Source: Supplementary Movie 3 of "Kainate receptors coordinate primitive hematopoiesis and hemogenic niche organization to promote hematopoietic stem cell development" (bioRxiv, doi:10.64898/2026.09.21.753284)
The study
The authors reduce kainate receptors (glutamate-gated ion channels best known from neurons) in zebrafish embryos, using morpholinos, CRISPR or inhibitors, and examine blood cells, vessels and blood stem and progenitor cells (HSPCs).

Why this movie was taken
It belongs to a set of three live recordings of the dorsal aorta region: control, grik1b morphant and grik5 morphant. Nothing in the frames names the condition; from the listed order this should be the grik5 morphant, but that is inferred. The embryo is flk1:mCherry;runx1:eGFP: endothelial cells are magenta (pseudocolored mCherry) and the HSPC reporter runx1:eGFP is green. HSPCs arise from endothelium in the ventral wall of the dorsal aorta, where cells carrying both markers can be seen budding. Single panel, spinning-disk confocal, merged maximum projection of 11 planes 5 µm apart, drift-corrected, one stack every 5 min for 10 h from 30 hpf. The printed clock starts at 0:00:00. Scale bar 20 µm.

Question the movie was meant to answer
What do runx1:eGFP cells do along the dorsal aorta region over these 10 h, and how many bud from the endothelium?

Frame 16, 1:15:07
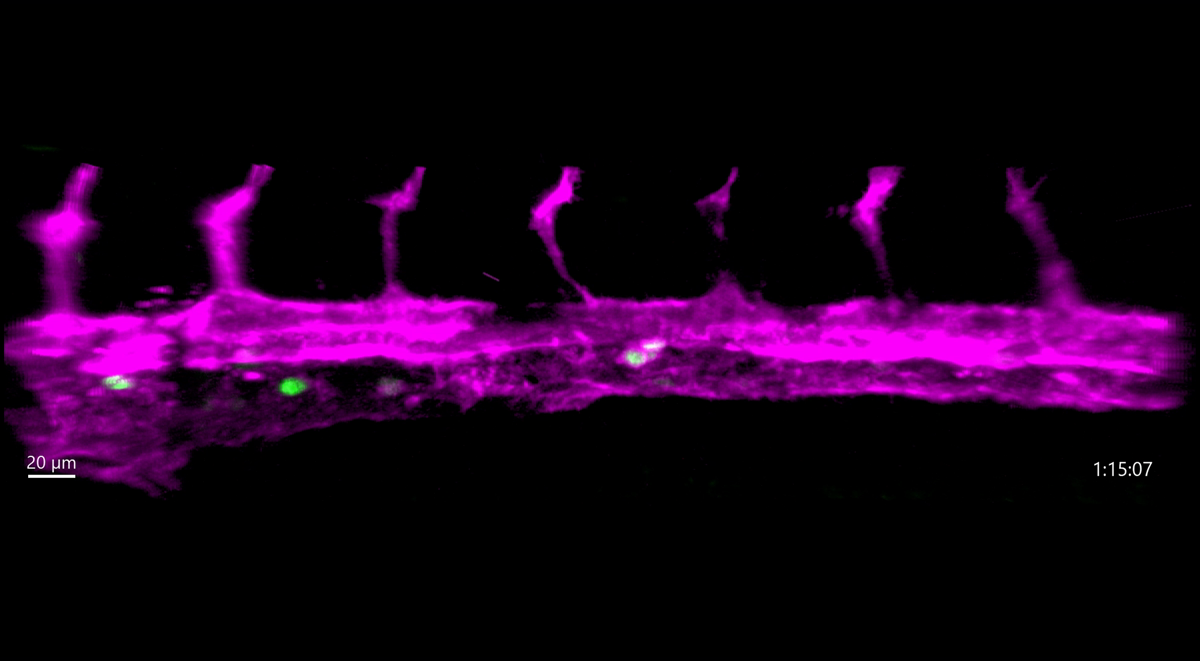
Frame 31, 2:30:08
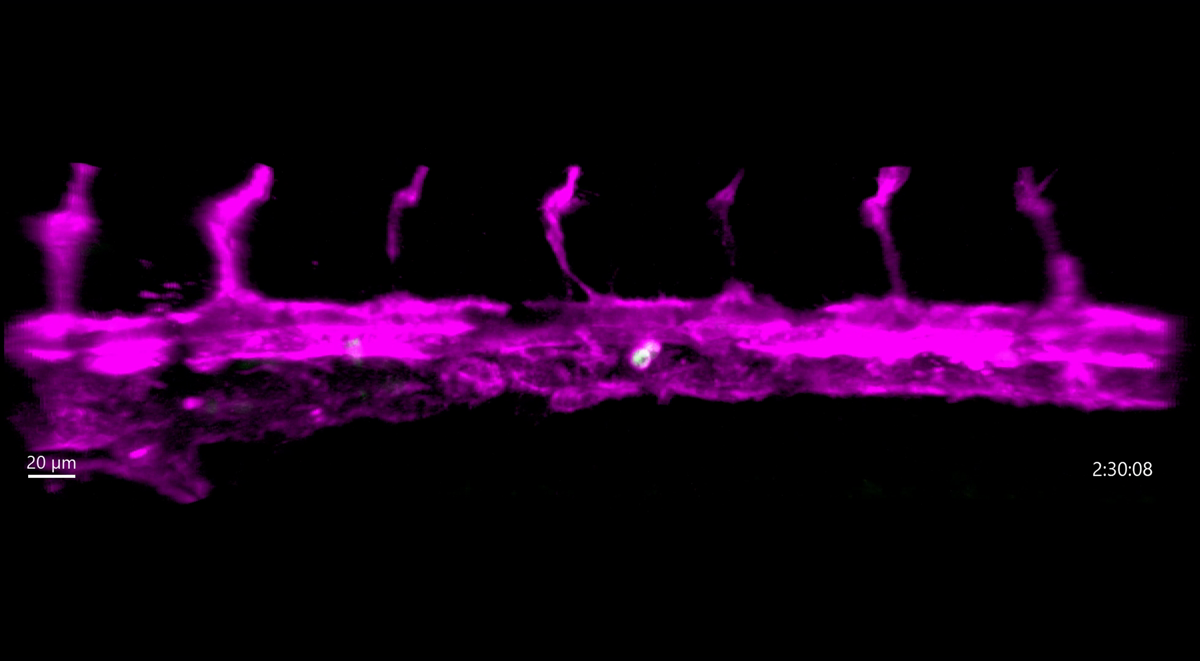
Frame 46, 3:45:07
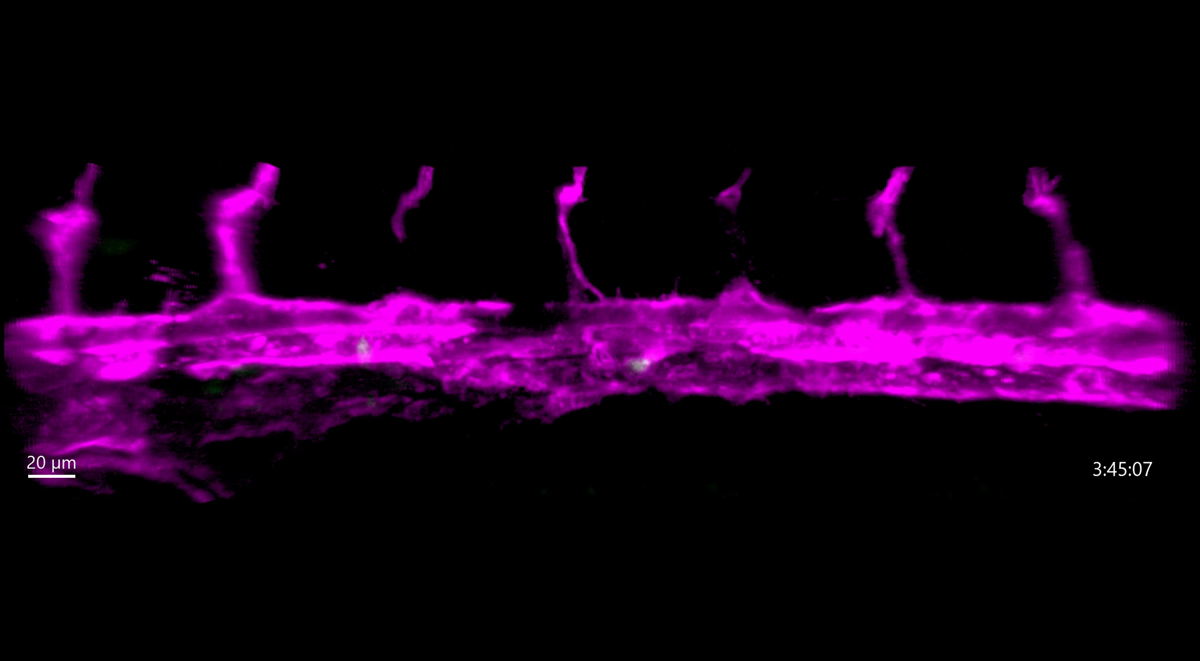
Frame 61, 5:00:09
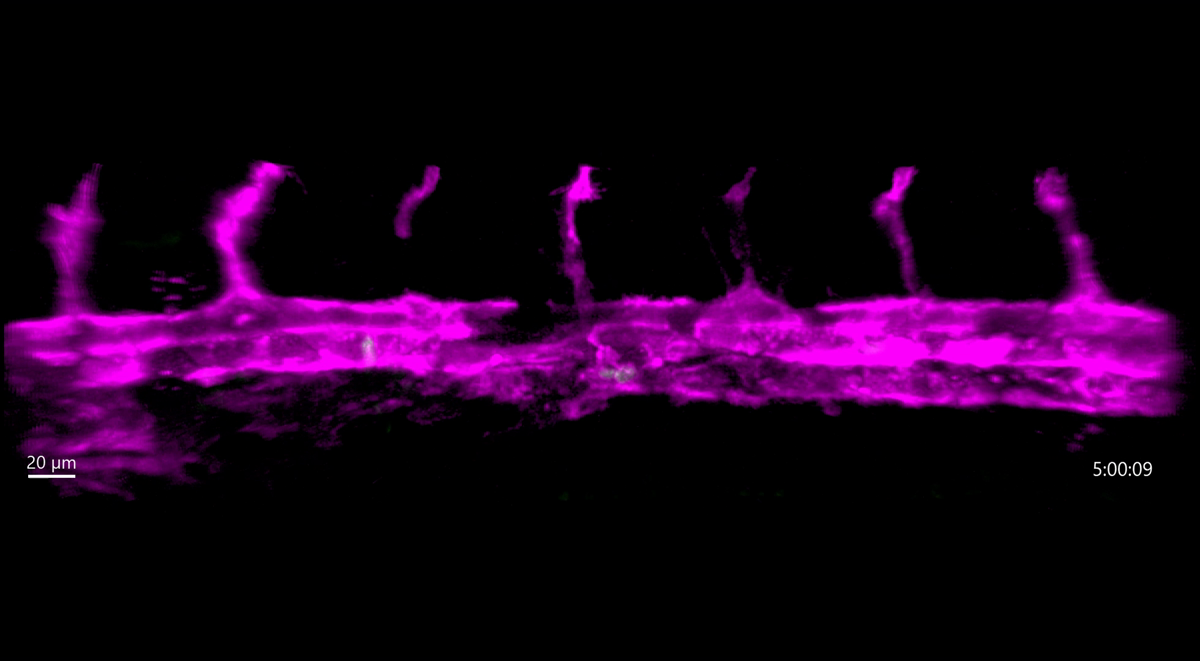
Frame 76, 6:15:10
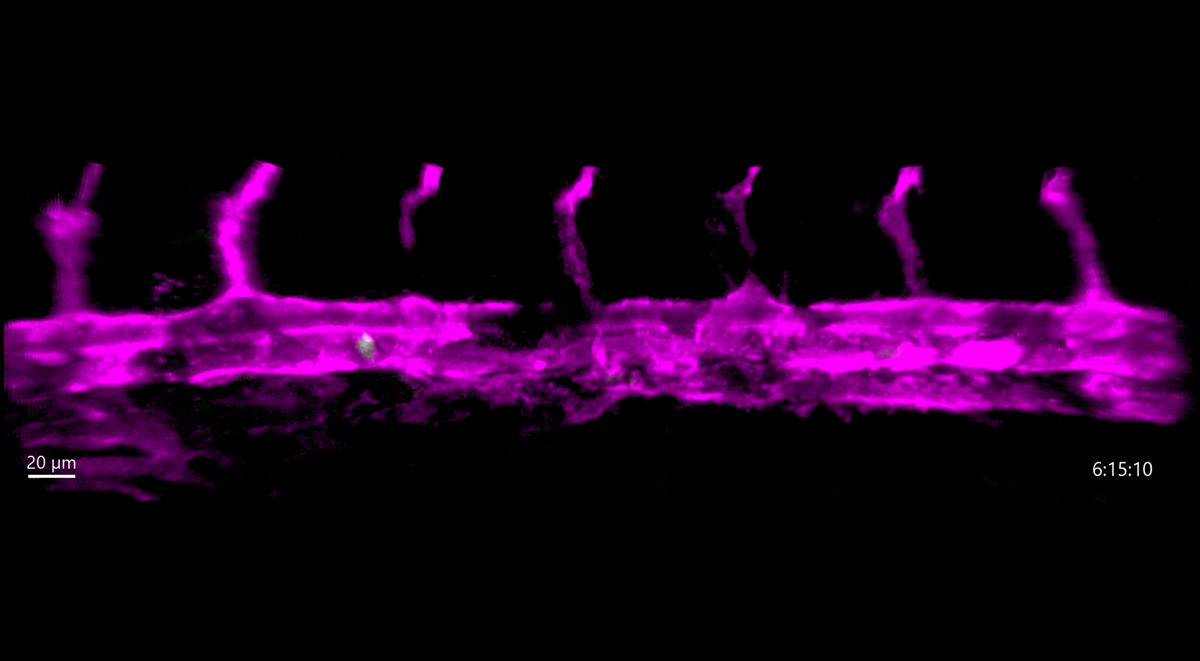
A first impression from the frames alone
A probable newborn HSPC stays under the aorta for about four hours beside an already round neighbour, then the two bodies crawl apart. Seen: a crescent-shaped double-positive floor cell closes into a compact body (about 0:35–1:10). It sits against a round double-positive neighbour, and the pair merges in outline, fades (3:35–3:45) and brightens again (4:00). The signal becomes two lobes and separates into two bodies moving independently (5:00–5:50). Known: emerging cells can remain under the floor for some time. Inference: release from the wall and departure from the niche are separate steps here, and the second is slow. The fading and recovery argue against simple death. Two lobes could also come from division of one body while the other was lost from view, so the pair at 5:10 need not be the original pair.

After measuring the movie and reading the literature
Blood stem cells linger beneath aorta, as expected
In one zebrafish embryo two touching cells marked as blood stem cells stay at the floor of the main artery for hours before two bodies part, but nobody can follow them individually through the middle of the movie, and one cell in the movie listed as the control waits about as long.

The decisive tests cannot be run here: whether the floor cell was cut off from the wall needs single optical planes, and whether the two late bodies are the original pair needs a nuclear marker. My attempt to carry identities through the merged phase failed. What follows concerns one pair in one embryo whose condition is inferred from listing order.

Blood stem cells in zebrafish leave the aortic floor downward, into the space between artery and vein. The first reader proposed that a floor cell closed off by about 1:10, waited four hours beside a round neighbour, and both then crawled apart.

The visible sequence is largely there. A crescent-shaped double-positive floor cell touches a round one from the first frame, shortens at frames 9-10, merges in outline with it at frames 26-27, and the green signal falls to a low at frame 47, recovers by frame 50 and falls again. Two bodies part at frames 61-62. The dimming is local, since another green floor cell holds its brightness.

Several measurements go against the story. The crescent lengthens again after frame 10. An mCherry-bright point stays at the floor while green beside it declines unevenly, 212 at frame 25 to 15 at frame 41 with partial recoveries between. Usually one body is resolved at frames 40-54. The late bodies may be the pair, daughters of one cell, or include a newcomer. One measurement also goes against the stalled-cell alternative: green near that point recovers at frames 31-35.

The long stay looks ordinary, on limited counts. In Movie 1, listed as the control, 1 of 4 sites examined shows a cell dropping from a floor pair at frames 10-12 and staying beneath it to frame 66, about 4.5 hours, with local dimming and partial recovery. The other 3 sites show long-lived floor cells without a clean drop. In Movie 2, 0 of 2 sites match. So one control event meets the first reader's own refutation test; it does not establish a distribution.

The source paper uses these movies for reduced budding and gives no residence times in the passages and figures checked. The nearest paper, PMC6105311, reports a mean 5.48 hours from cup shape to exit, amoeboid behaviour beneath the floor, and sub-aortic division in 31% of sequences. What remains new is only a similar, poorly traceable pair in a presumed grik5 morphant. No claim about kainate receptors or cause follows.

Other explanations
Overlapping possibilities; percentages do not sum to 100. (1) The floor cell was still attached, or never left the wall, by 5:00, about 40%. For: mCherry peak stays put while GFP declines, strand to fr 60. Against: the wall itself is mCherry-bright, and GFP beside it recovers at fr 31-35. (2) The two bodies at 5:05 are daughters of one cell, about 35%. For: mostly one body at fr 40-54, lobes at fr 55-58, two at fr 61; sub-aortic division is common. Against: no mitotic figure seen, no nuclear marker. (3) A newcomer replaced one member, about 20%. For: small GFP bodies touch the pair at fr 19 and 21, gap at fr 67-69. (4) Death or macrophage uptake of the floor cell, about 10%. For: bright compaction at fr 23-25 then GFP loss at fr 26-27, resembling published dooming. Against: no lasting debris seen; no macrophage or death marker, so untested. (5) Global focus, exposure or bleaching artefact: rejected for the fade in this movie and for the similar dimming in the control.

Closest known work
Nearest: PMC6105311 (Lancino 2018; passages opened). Same: slow, variable exit (mean 5.48 h from cup shape, n=66), extensions and amoeboid behaviour beneath the floor before release, a foot holding the cell to the floor, sub-aortic mitosis in 31% of sequences. Differs: mostly 48 hpf, other markers, no kainate-receptor knockdown, and time is to exit rather than waiting after it. Left as new: only that a similar pair is seen from 30 hpf in a presumed grik5 morphant. PMC11136496 (passages opened): an extruded daughter stays in contact with the aortic floor; blood cells lodge in the sub-aortic region; later stages. PMC11986847 (passages opened): emerged precursors can reside in the underlying vascular niche. PMC9524573 (passages opened): macrophage grooming and dooming, mostly in caudal tissue, relevant to a rival.

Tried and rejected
Global focus or exposure: rejected. The reference window in a check was empty (0 signal) and is not used. Watershed did not recover the two bodies consistently while merged. The lower-body tracker in a check drifts into the merged mass after fr 27 and is not used as a cell track; its mCherry-point sampling also jumps between frames (for example GFP 25 at fr 19, 155 at fr 21), so those values show a trend only. In my first report I gave a control wait of 4.8 h and a GFP recovery to 70 at fr 67; both cross the uncertain fr 66-67 step, so I now give 4.5 h and recovery to fr 66 only. A peak count of all GFP bodies includes the scale bar, clock and passing cells and is not used for counting emergences. Condition difference in waiting time: untestable with one embryo per movie.

